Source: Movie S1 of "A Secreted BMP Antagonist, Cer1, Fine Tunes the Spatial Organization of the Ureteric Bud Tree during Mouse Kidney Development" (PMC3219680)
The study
The authors ask what Cer1, a member of the Cerberus/Dan family of secreted signal-binding proteins, does in the embryonic mouse kidney. They compare normal kidneys with kidneys carrying a transgene in which a Pax2 promoter fragment drives extra Cer1 in the ureteric bud, the epithelium that forms the ureter and collecting duct system.

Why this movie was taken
To follow the ureteric bud continuously in organ culture, away from the rest of the body. Kidney rudiments were dissected at E11.5, placed on permeable membranes at 37°C and photographed every 20 min for 120 h. Greyscale fluorescence: HoxB7Cre switches on yellow fluorescent protein from the Rosa26 locus (RYFPR26), marking the ureteric bud; the Cer1 transgene also carries eGFP. Left panel: HoxB7Cre; RYFPR26 (control). Right panel: HoxB7Cre; RYFPR26; Cer1 (extra Cer1). The clock between them runs from 00:00:00 to 120:00:00 (h:min:s). No scale bar is visible in the frames checked.

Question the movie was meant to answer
Does extra Cer1 in the ureteric bud affect how the bud grows and branches in culture, and if so, how?

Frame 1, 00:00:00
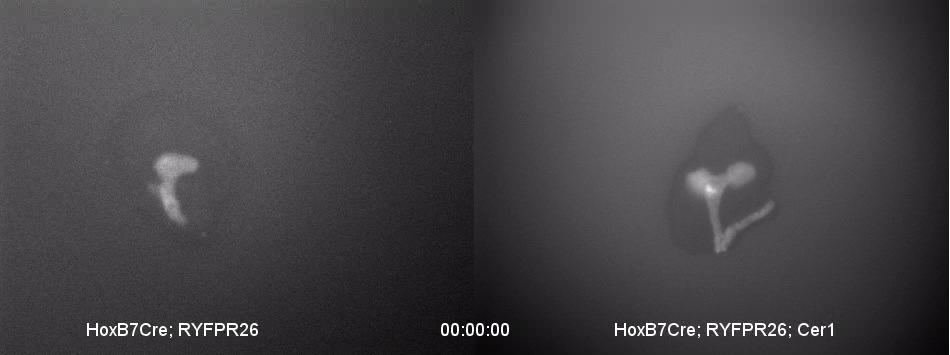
The embryonic kidney grows through a conversation between two tissues: the ureteric bud, an epithelial tube that sprouts from the nephric duct, and the metanephric mesenchyme around it. From other work, mesenchymal GDNF acts through Ret on the bud tips, mainly by directing cells to move into new tips and much less by setting their division rate (PMC4760680). Added BMP4 interferes with branching, and embryos with reduced Bmp4 can have defective stalk elongation (PMC3084290); Wnt11 from the tips helps sustain GDNF. The tips in turn induce the mesenchyme to form nephrons. Mouse Cerberus has been reported to interact with BMPs, Nodal and activin (PMC4300205), so extra Cer1 released by the bud could shift this balance, and organ culture tests that without input from the rest of the body.

Both buds have already invaded and are at about the first branching, as expected at E11.5. The control bud has a stalk topped by a broad, lopsided head, probably an early T seen obliquely. The Cer1 bud has a thin stalk ending in two distinct swollen ampullae, and a second labelled tube meeting its base is probably retained nephric duct. Unlabelled mesenchyme shows only as a dark silhouette, clear around the Cer1 bud and faint around the control. The Cer1 bud may thus start slightly ahead, so later differences must be judged against this baseline; brightness is no guide to Cer1 level, since eGFP and YFP may both contribute.

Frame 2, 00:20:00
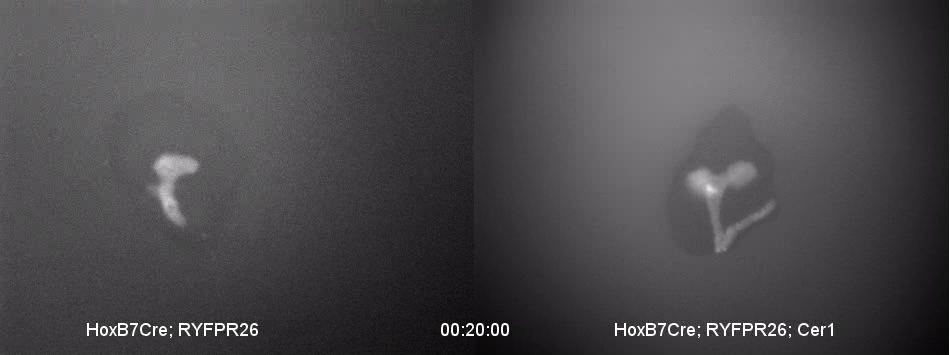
Neither ureteric bud changes its architecture in these first 20 minutes: the control keeps its single lopsided head on a curved stalk, and the Cer1 bud keeps its two ampullae, thin stalk and attached tube, with no new tip or cleft in either. That fits the pace of the process. In other kidney cultures, a bud tip takes many hours to swell, flatten and split, because reshaping depends on repeated cell divisions and on cells rearranging within the epithelium, so one interval is too short to reveal a difference between genotypes.

The stillness also shows that both rudiments are sitting stably on their membranes, without visible collapse or retraction after dissection, so this pair of frames serves as the baseline. The mesenchyme's outline is likewise unchanged around the Cer1 bud; the brighter surroundings reflect background illumination, not a tissue response. Nothing here yet bears on what Cer1 does.

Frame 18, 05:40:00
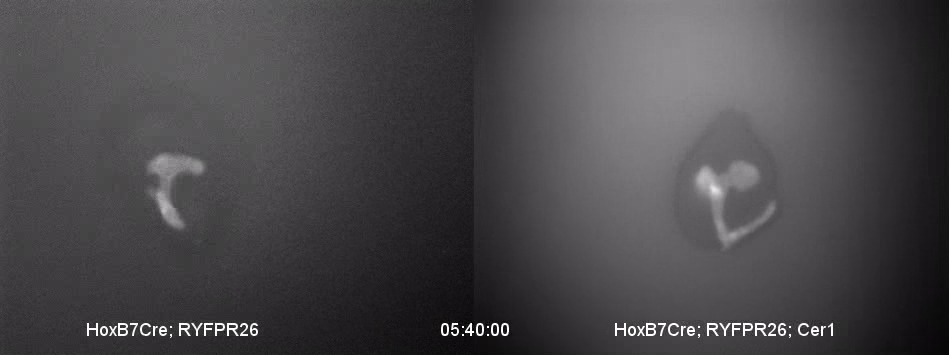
The control ureteric bud is lengthening its first two branches: its head spreads sideways on both sides of the stalk, gradually over these five hours, into a clear T with a wider crossbar and a better defined neck. This supports the earlier reading of an early T. Growth at the two ends is probably driven by GDNF–Ret signalling, with division and cell rearrangement both contributing, though neither is resolved here.

The Cer1 bud keeps two ampullae and forms no new tip. The ampulla nearest the bright stalk junction becomes narrower and more upright, while its partner looks rounder. This could be early reshaping, or the bud tilting as the rudiment settles. The surrounding mesenchyme draws into a smoother, slightly narrower teardrop, probably as cohesive cells round up after dissection.

Neither bud has started a second round of branching. The control's faster widening may simply be it catching up from an earlier stage, so it does not yet show an effect of Cer1.

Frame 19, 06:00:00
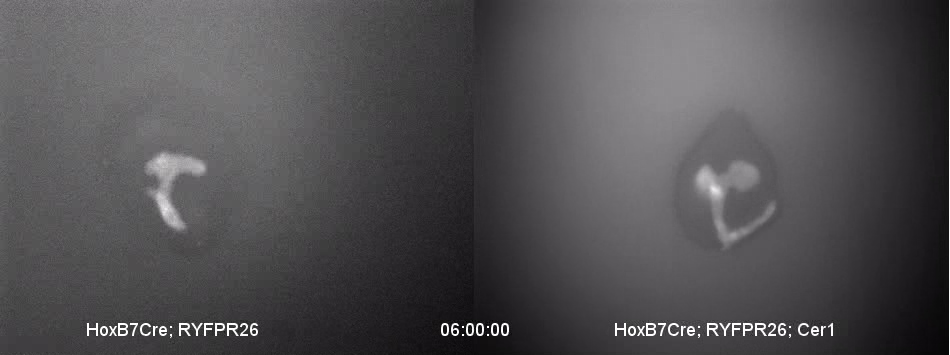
Neither ureteric bud starts a new branch in these 20 minutes. The control keeps its T, and its crossbar is at most marginally wider, which fits the slow lengthening of the first two branches but is too small a step to count on its own. The Cer1 bud keeps its two ampullae, stalk and attached tube, and its mesenchyme holds the same teardrop outline. The control epithelium looks brighter, but its background brightens too, so this does not show a rise in YFP.

The control's anatomy can be read a little better. A short spur leaves the lower end of the neck, in line with the brighter oblique tube below it, and is probably the free end of retained nephric duct. The oblique tube may be duct alone, or duct lying along a stalk that continues downward; the second reading would explain why it is brighter than either the spur or the neck. Both rudiments probably carry some duct, as the Cer1 bud clearly does, and stalk lengths cannot be compared until it is clear where the control's stalk ends. No effect of Cer1 can be inferred yet.

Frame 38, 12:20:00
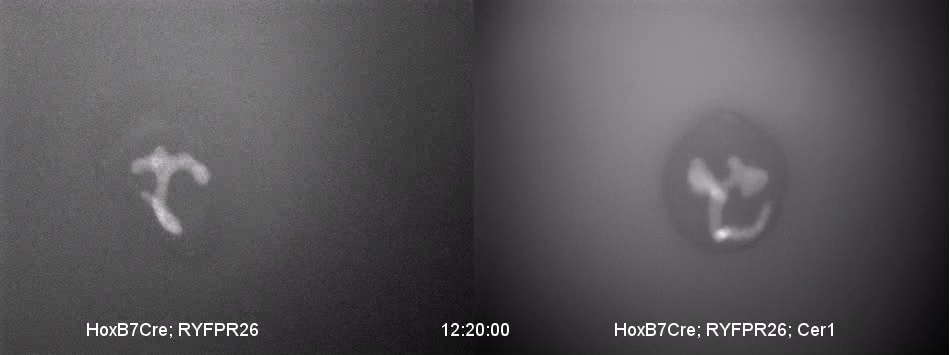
Both ureteric buds are now starting a second round of branching. In the Cer1 bud, the ampulla farther from the stalk loses its round shape, flattens by about 9 h and becomes two-lobed by about 10 h, with a notch between a small knob and a broader end. Its partner lengthens and broadens at its tip without clearly splitting. This favours real reshaping over the tilting considered earlier.

The control's two arms keep lengthening. A bud rises from the crossbar above the stalk, clearest by 12 h, while a shoulder appears on the longer arm, whose end is swelling. These may be new tips, or branches turning out of plane. Ret-guided cell movement into the new tips, with cell division adding bulk, probably drives this in both; tip cells in other cultured kidneys divide about every 14–15 h (PMC4760680), so most cells could have divided only about once by now.

The Cer1 rudiment's mesenchyme rounds from teardrop to near-circle, probably through cell cohesion and spreading, and the attached duct bends with it, so stalk length remains hard to compare. Extra Cer1 has not prevented branching, but its slight head start still precludes comparing rates.

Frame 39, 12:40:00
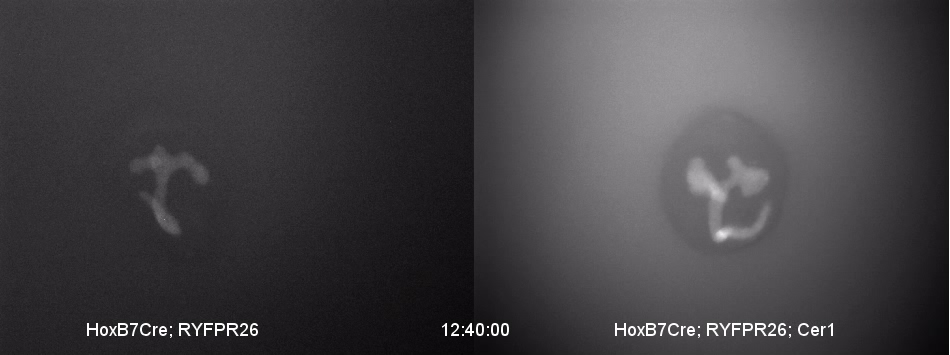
Neither ureteric bud adds a tip or deepens a cleft in these 20 minutes, so the second round of branching continues too slowly to register in one interval. The control epithelium keeps its two arms, the bud above the stalk and the shoulder on the longer arm. Its fluorescence drops evenly along bud and duct together with the background, so this reflects illumination or exposure rather than YFP loss or cell death.

Because the control's small bud and shoulder keep their shape under the dimmer light, they are real parts of the epithelium and not glare. Whether they are new tips or arms turning out of plane is still open; the brighter patch at the base of the small bud probably marks tubes overlapping in depth.

The Cer1 bud likewise keeps its two-lobed far ampulla, its broad partner and its rounded mesenchyme. This interval gives no new evidence about Cer1.

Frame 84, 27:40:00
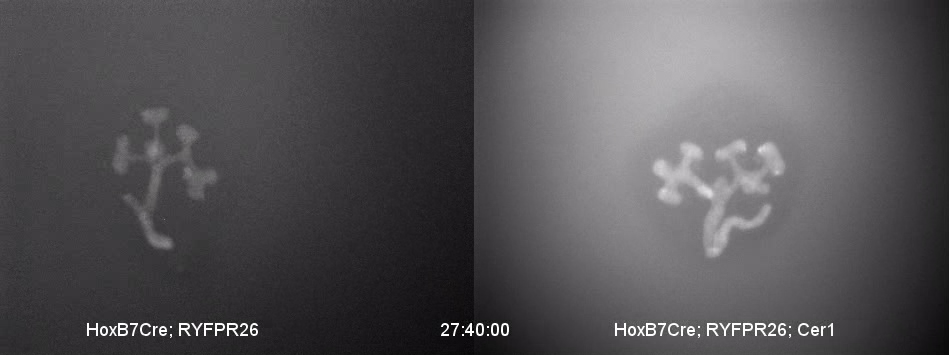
Both ureteric buds complete their second round of branching and start a third, so extra Cer1 does not block repeated branching up to this stage. In the control, the small bud above the stalk and the shoulder on the longer arm lengthen into separate branches, which settles the earlier doubt: both were new tips. By 22–27 h, several control tips flatten into bars or T shapes while the tubes behind them stay slender and the stalk lengthens.

In the Cer1 bud, the far ampulla resolves first into separate branches. Its partner stays a broad fan until about 20 h, then divides into three lobes by 25 h, and a small bulge appears at the main fork. Tip proliferation with cell rearrangement probably drives this in both. A few bright puncta appear in the outer Cer1 tips by about 27 h; they could be dying cells or cells with strong eGFP.

The Cer1 stalk seems to broaden mainly because the attached duct swings up beside it, closing the V between them until only a faint line separates the two tubes. Its branches also look stouter than the control's, perhaps partly from brightness. Its mesenchyme spreads and fades in outline, probably flattening onto the membrane. Tip numbers remain roughly similar.

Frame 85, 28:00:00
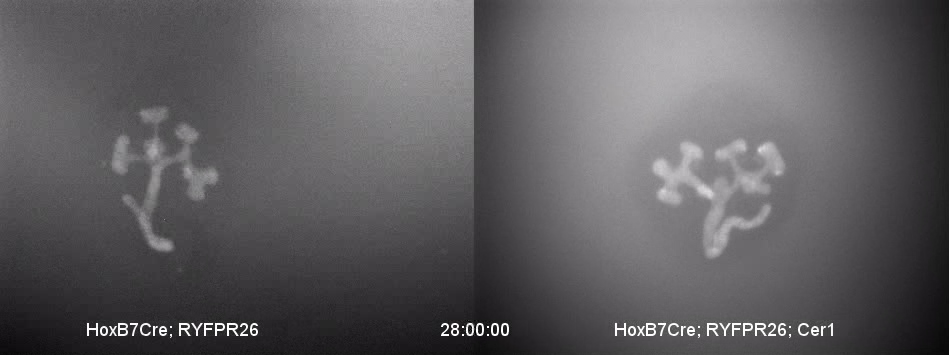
Neither ureteric bud adds a branch or visibly splits a tip in these 20 minutes. Both are partway through the third round, and one interval remains too short for division and cell rearrangement to remodel a tip. The control keeps its flattened, bar-like tips on slender tubes, and the Cer1 bud keeps its lobed branches, broad stalk and attached duct, with its mesenchyme still visible as a rounded shadow.

The control epithelium looks brighter, but the empty field around it brightens even more, so illumination or exposure explains this rather than increased YFP. The change does help with one open point: the control's connecting tubes stay thin in brighter light, while the Cer1 branches stay stout as their background dims slightly. Brightness alone is therefore a less likely explanation for the difference in calibre, although overlap, focus and unverified equal magnification still prevent attributing it to Cer1. Tip numbers give no new evidence of an effect on branching.

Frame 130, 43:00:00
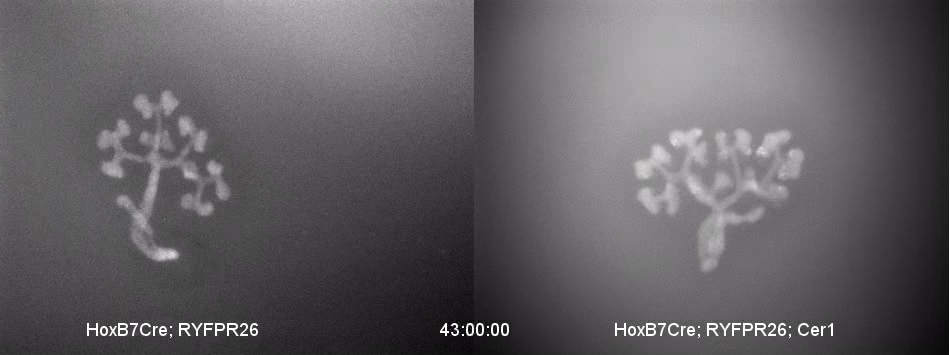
Both ureteric buds complete a third round of branching and start another. In the control, the bar-like tips notch by about 33 h and separate into paired ampullae by 38–43 h, and the uppermost pair is already becoming bilobed. The bright patch above the stalk also resolves into a two-lobed ampulla by about 30–33 h, so it was a branch pointing along the line of sight. This is the expected cycle of swelling, flattening and splitting, probably sustained by GDNF–Ret–Wnt11 feedback. The Cer1 bud's lobes divide on a similar schedule into a broad fan of crowded tips, and the bulge at its main fork becomes a separate ampulla. Tip numbers stay roughly comparable, so extra Cer1 is not clearly slowing branching.

The control keeps a long, slender stalk, while the Cer1 trunk below the fork widens into a sac with bright edges and a dimmer centre. Because this sac grows out of the stalk and duct already lying side by side, two pressed tubes explain it more simply than a dilated lumen. The duct's free part shortens and now leaves the trunk close to the fork. The control's base opens into two outlines in a similar way, so some of this may be a culture effect. Reduced stalk elongation remains possible, but with one kidney of each genotype it is only suggestive.

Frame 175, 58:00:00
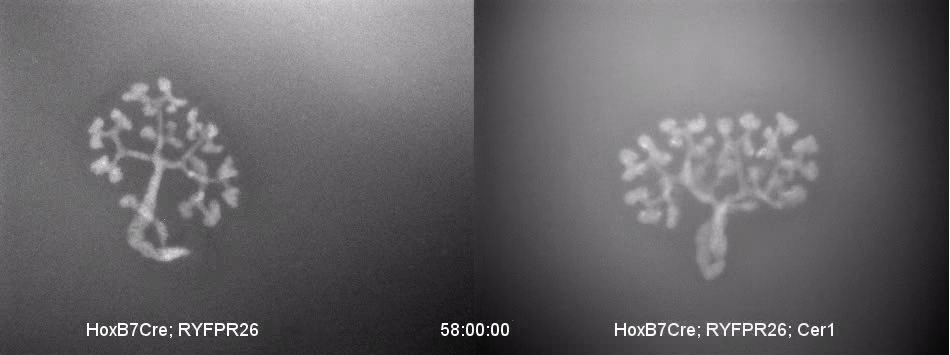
Both ureteric buds add another generation of tips, so extra Cer1 still does not stop branching. In the control, the outer ampullae flatten and notch from about 48 h and many are paired by 58 h. The Cer1 bud's outer tips follow a similar course, with lateral lobes clear by about 53 h. Both crowns widen by roughly a sixth, so growth is concentrated at the periphery, where tips probably keep proliferating towards fresh GDNF-expressing mesenchyme. The Cer1 crown stays broader and more crowded, with interior swellings that are probably branches overlapping in depth, so exact tip counts are unreliable.

Neither stalk lengthens much. The Cer1 trunk narrows near the fork while its lower part keeps bright edges around a dim centre. The control's base opens into a loop around a dark gap, so a folded or paired tube is at least as plausible as a dilated lumen for the Cer1 sac. This weakens any case for a Cer1-specific stalk dilation.

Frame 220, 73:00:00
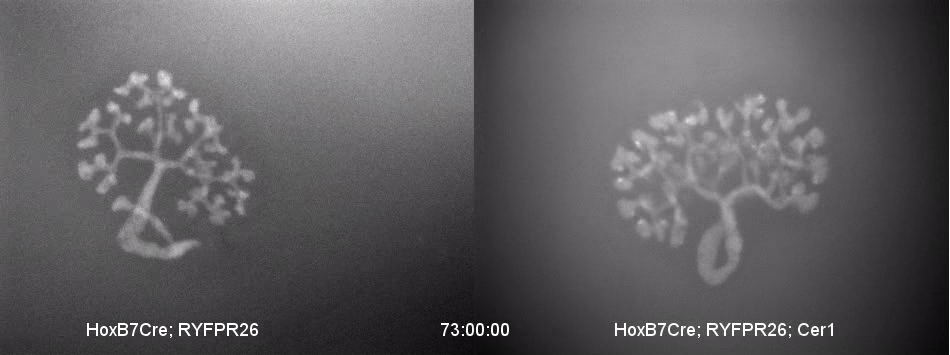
Both ureteric buds keep branching, so extra Cer1 still does not stop tip splitting three days into culture. In the control, the ampullae of the lower lateral cluster broaden, notch by about 63–65 h and separate into small lobed clusters by 68 h, while the opposite flank also divides and spreads. The Cer1 crown gains new outer lobes and extends over its top and down its flanks. The control crown widens by nearly a fifth and the Cer1 crown by about a tenth, and the inner branches change less, consistent with tip-focused growth. The Cer1 crown remains more crowded, but overlap prevents a reliable count.

The Cer1 bud's free duct tucks up under the main arm and by about 66 h can no longer be told apart from it, so part of that arm's outline may be duct. Below the fork, the trunk opens into a ring with a centre about as dark as the background. This favours a loop formed by stalk and folded-back duct over a dilated lumen, which should retain labelled walls above and below. The control's epithelium below the duct crossing lengthens by about a quarter while the part above it does not, so stalk growth should be judged over the whole path, not just the unlooped part.

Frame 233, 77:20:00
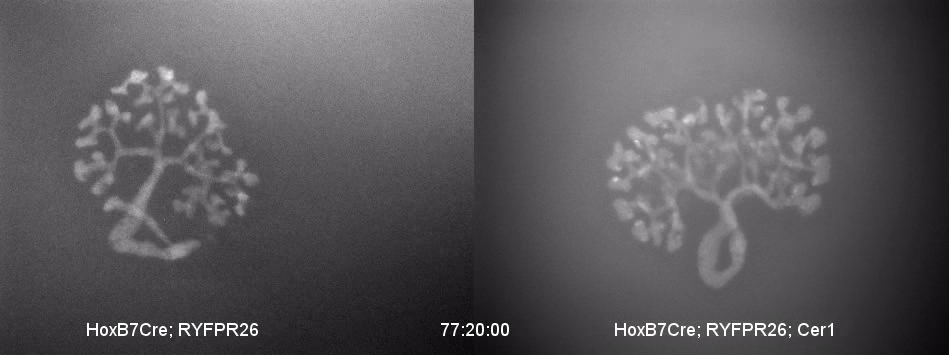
Both ureteric buds are partway through another cycle of tip remodelling, with no wholesale new generation in these four hours. On the Cer1 crown's flank away from the puncta-rich side, one ampulla gradually flattens into a broad bar across its tube, and the lowest tip becomes more lobed, while a neighbouring pair keeps its Y shape. Such flattening usually precedes splitting and probably reflects continued proliferation and cell rearrangement in the tips. The control's lower lateral cluster moves outward and its lobes spread, while the inner forks stay the same. Both crowns widen only by a few per cent, so extra Cer1 still leaves tip remodelling active.

The control's gap at the base widens as the stalk's lower end shifts outward, and the thin tube crossing it now looks continuous with the spur beyond the stalk. This strengthens the case for overlapping duct and stalk. The Cer1 loop opens too, its central gap growing by about two fifths in area as its outer limb bows outward, while the stalk itself barely lengthens. Bowing of both bases suggests that tubes held at their ends are bending as they grow, though tissue spreading could do the same.

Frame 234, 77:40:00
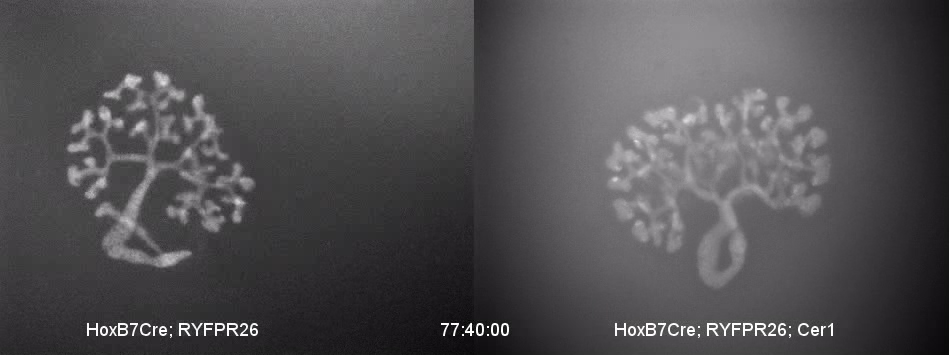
Neither ureteric bud adds a tip or deepens a cleft in these 20 minutes, so both remain within the same cycle of tip remodelling. The control epithelium shifts almost as one piece, crown, stalk and duct together, with every fork and lobe cluster retained. Coordinated growth would not carry all the branches the same way in one interval, so the rudiment was probably repositioned and refocused, perhaps when the culture was handled. Its apparent spread of a couple of per cent is too small to count as growth, and its sharper contrast comes with a darker background rather than more YFP.

The clearer view does help at the control's base: the thin tube can be followed from the spur, across the stalk, to the far end of the lower tube, which supports overlapping tubes rather than a dilated lumen. The Cer1 bud is indistinguishable from before, with its crowded crown and basal loop unchanged, so nothing new bears on Cer1.

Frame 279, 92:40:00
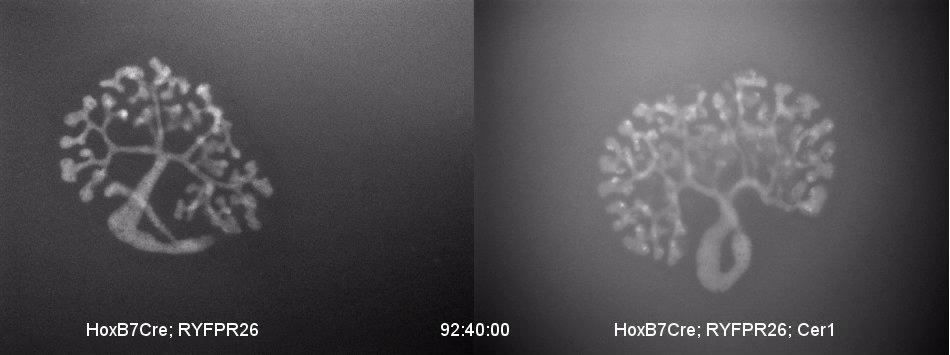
Both ureteric buds keep extending their outer branches, with tip remodelling continuing alongside. In the control, the lateral cluster moves steadily outward on lengthening tubes and the crown widens by about a seventh, but most forks persist and few clear new pairs form. The Cer1 crown widens by only about half as much, yet its flank and upper tips become more lobed, with T-shaped or notched ends. Extra Cer1 therefore still permits splitting; crowding prevents a reliable count. Cell addition at the tips and tube lengthening probably continue in both.

The lower trunks thicken in both: the control's stalk base broadens into a wedge, and the Cer1 loop's limbs thicken while the loop as a whole enlarges, so its central gap widens until about 90 h. Lumen dilation, epithelial growth or flattening could explain the thickening. Because both genotypes do it, culture is a likelier cause than Cer1, and dilation may contribute alongside the overlapping tubes inferred earlier. Neither stalk lengthens by more than a few per cent here, although the control's fork-to-end path is already nearly twice that of the Cer1 stalk, from about equal lengths at the start.

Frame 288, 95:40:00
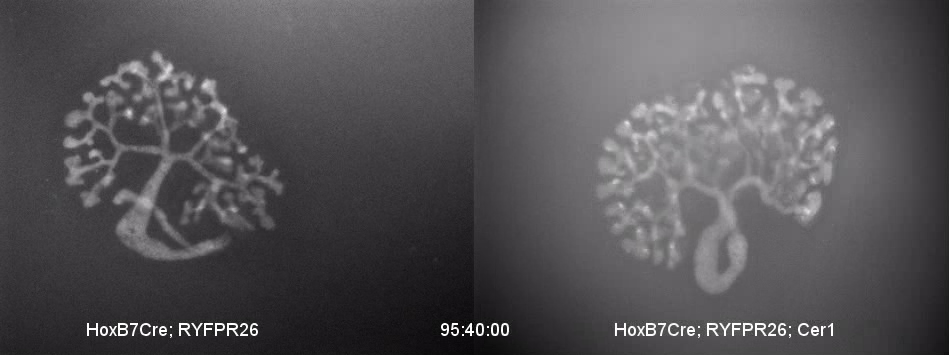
Both ureteric buds keep their branching pattern through these three hours, and no clear new pair of tips forms in either. The control epithelium continues its gradual expansion: the crown widens by a few per cent, the lateral cluster moves outward, and its end branches separate into a plainer fork. Part of this is a drift of the whole rudiment, but the crown's top and the basal tubes also move apart, so some real growth, probably tip proliferation and tube lengthening, seems likely.

The Cer1 bud is nearly static until about 95 h. Its flank away from the puncta-rich side then abruptly sharpens, and tips there narrow into bars along the margin. In the same 40 minutes the gap in the basal loop shrinks by about a quarter. This is too fast for division-driven remodelling, reaches flank and base together, and comes as the background beside that flank brightens, so a shift in the fluid film, membrane or focus is likelier, perhaps pressing on or optically distorting the tissue. It is not evidence of splitting or of a Cer1 effect.

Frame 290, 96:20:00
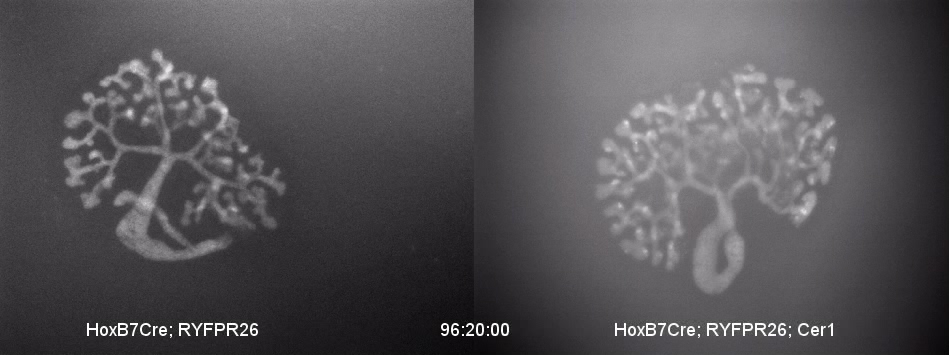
Neither ureteric bud adds a branch or completes a split in these 40 minutes, as expected from the hours that division and cell rearrangement need to remodel a tip. The control epithelium keeps every fork, its lateral cluster and its overlapping basal tubes. The Cer1 bud's signal nearly vanishes at 96:00 and returns by 96:20 with the same tips, arms and loop. Its background darkens with it, so this is a lapse in illumination or exposure; YFP loss and cell death would not reverse this way.

When the signal returns, some long, thin tubes rising from the Cer1 bud's main arms into the crowded crown can be traced more easily, supporting the earlier view that its inner branches are slender and overlap in depth. The tips on the flank away from the puncta-rich side remain narrow along the margin, with the lowest cluster slightly narrower still. Such quick change still suggests a shift in fluid, membrane or focus, and says nothing new about Cer1.

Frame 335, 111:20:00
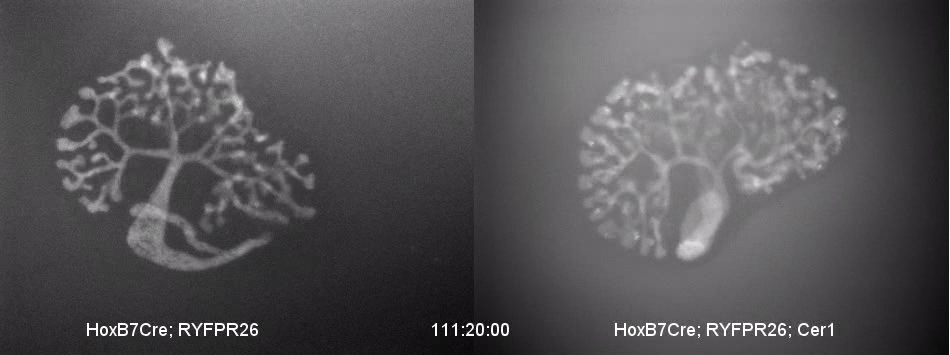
The control ureteric bud keeps expanding by extending its outer branches: its crown widens by about a sixth, the lateral cluster spreads outward, and the inner forks persist. Its basal tube beyond the duct crossing also lengthens by about a fifth into a tapering arc, so stalk or duct growth continues away from the crown. The Cer1 crown widens by roughly a tenth and keeps lobed tips around its margin, so extra Cer1 still permits growth. Cell addition at tips and tube lengthening probably continue in both, but crowding hides new splits.

The Cer1 bud's basal loop closes abruptly, in the single step between 102:40 and 103:00: the open ring becomes a filled oval, the nearby flank folds upward, and an edge appears in the background beside both. Such speed, and the simultaneous change in two places, points to a shifting membrane or fluid edge pushing the tissue over itself, rather than growth. The oval then narrows gradually by 111 h into a shorter, tilted trunk that is brightest at its lower end, probably where its limbs stack and add their signals. The shorter-looking trunk therefore cannot be taken as Cer1-reduced stalk elongation.

